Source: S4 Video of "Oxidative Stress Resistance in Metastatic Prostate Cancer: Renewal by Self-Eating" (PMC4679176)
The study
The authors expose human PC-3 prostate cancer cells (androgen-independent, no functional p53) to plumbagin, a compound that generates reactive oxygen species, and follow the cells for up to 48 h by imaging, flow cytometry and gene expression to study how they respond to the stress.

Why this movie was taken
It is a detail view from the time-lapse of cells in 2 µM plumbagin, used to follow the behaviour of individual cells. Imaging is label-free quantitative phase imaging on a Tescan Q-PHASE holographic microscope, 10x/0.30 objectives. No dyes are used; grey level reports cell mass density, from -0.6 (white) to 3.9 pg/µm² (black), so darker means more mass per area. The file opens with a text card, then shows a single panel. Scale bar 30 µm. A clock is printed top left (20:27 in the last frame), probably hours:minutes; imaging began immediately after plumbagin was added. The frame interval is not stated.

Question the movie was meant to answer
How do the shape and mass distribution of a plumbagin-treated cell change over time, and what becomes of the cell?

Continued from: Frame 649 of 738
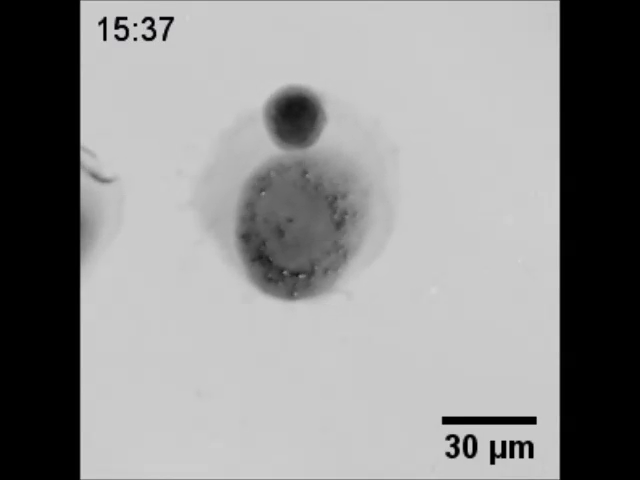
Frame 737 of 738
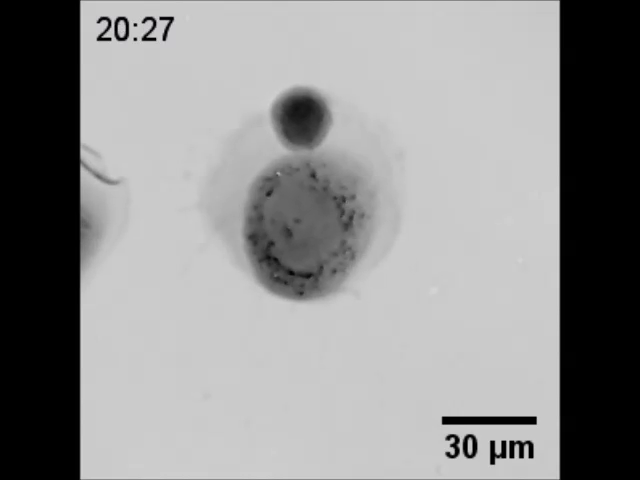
The giant PC-3 cell stays arrested for almost five more hours, with no respreading, new bleb or breakdown, and its dry mass holds steady. The nuclear oval, its likely nucleoli and the granule ring keep their arrangement. Granule contrast sharpens around 17:07 and again by 20:27, each time as all the cells shift sideways together. Stage and focus drift therefore explain it better than organelle movement.

The movie thus shows one bleb swelling for hours and collapsing abruptly, then about 15 hours of stillness in a cell whose granules hardly moved from the start. "Reverse oncosis" describes the regained outline, but not a recovery: motility and organelle transport never visibly return, and more than a quarter of the dry mass present at 00:00 is gone for good. The cell is probably dead without having shrunk or fragmented as in apoptosis. In other prostate cells, large persistent blebs, swelling, rupture and continued attachment mark lytic death (PMC6994697). The lasting body and lamella probably persist as a passive, attached residue; a membrane-integrity dye would be needed to test this. The small cell remains compact, dense and equally inactive.

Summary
Adherent cells resist osmotic swelling by ATP-driven ion pumping and a contractile cortex beneath the membrane; plumbagin's oxidants can impair both. The giant PC-3 cell began spread and attached, but its granules hardly moved even in the first hours. A spot at its edge, faint from about 00:50, became a 3 µm bleb by 01:48, reaching roughly 15 µm by 02:26, 37 µm by 03:31 (mostly in an unrecorded hour) and 52 µm by about 04:11 without retracting. The bleb became several-fold more dilute and excluded the granules, so it filled mainly with water plus cytosol drawn from the body, which paled. It then spread over almost the whole body. The authors mark rupture at 04:57, but the margin vanished only around 05:15, when a tenth of the pair's dry mass was lost within minutes. By 05:35 the giant cell had lost about 27% of its starting mass; little more left by 20:27, without new blebs, ruffling or respreading. The cell is probably dead. The small neighbour blebbed from about 00:08, lost its bleb by 03:31, pales by about a fifth overall and stayed compact.

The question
The movie answers this largely for shape and mass: dilute swelling confined to one bleb (frames 275-381), slow mass loss before collapse, abrupt loss at collapse (397-399), then a return to roughly the earlier body outline at clearly lower mass (415-737). This fits lytic, oncosis-like death better than apoptosis, since the nucleus neither condensed nor fragmented; in other prostate cells, large persistent blebs and a steep mass drop mark lytic death (PMC6994697). The final fate is inferred from about 15 hours of stillness, without a viability marker, so "reverse oncosis" is supported as a change of shape but not as recovery. Untreated PC-3 cells in a companion movie crawl, change shape and divide, so this arrest is not normal; but a degenerating cell there also bears a lasting pale dome, so one cell cannot attribute the bleb to plumbagin.

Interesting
1. The giant cell's granules and nucleoli keep nearly the same arrangement from the first frame, before any bleb, to the last, while untreated cells change within tens of minutes. Arrest may therefore precede swelling and help cause it. I am moderately sure, since the clock's zero may not be drug addition; an ATP reporter with mitochondrial tracking from drug addition would test the order.

2. The mass loss came in stages: about 14% before the collapse, about 10% of the starting mass during it, a few percent just after, then almost none. The small cell's mass stayed constant after 03:31, so this is not drift in the measurement. The early loss suggests a leaky bleb, and the plateau either resealing or an immobile residue. Propidium iodide, soluble cytosolic GFP and photobleaching across the neck would separate these.

3. Three cells here formed pale domes and lost them at different times; the edge neighbour's emptied in place between 03:33 and 03:37, leaving curved strands. A cluster of other plumbagin-treated cells formed similar domes one after another. A shared response is plausible; a membrane dye, many cells, vehicle controls and antioxidant pretreatment would test it.

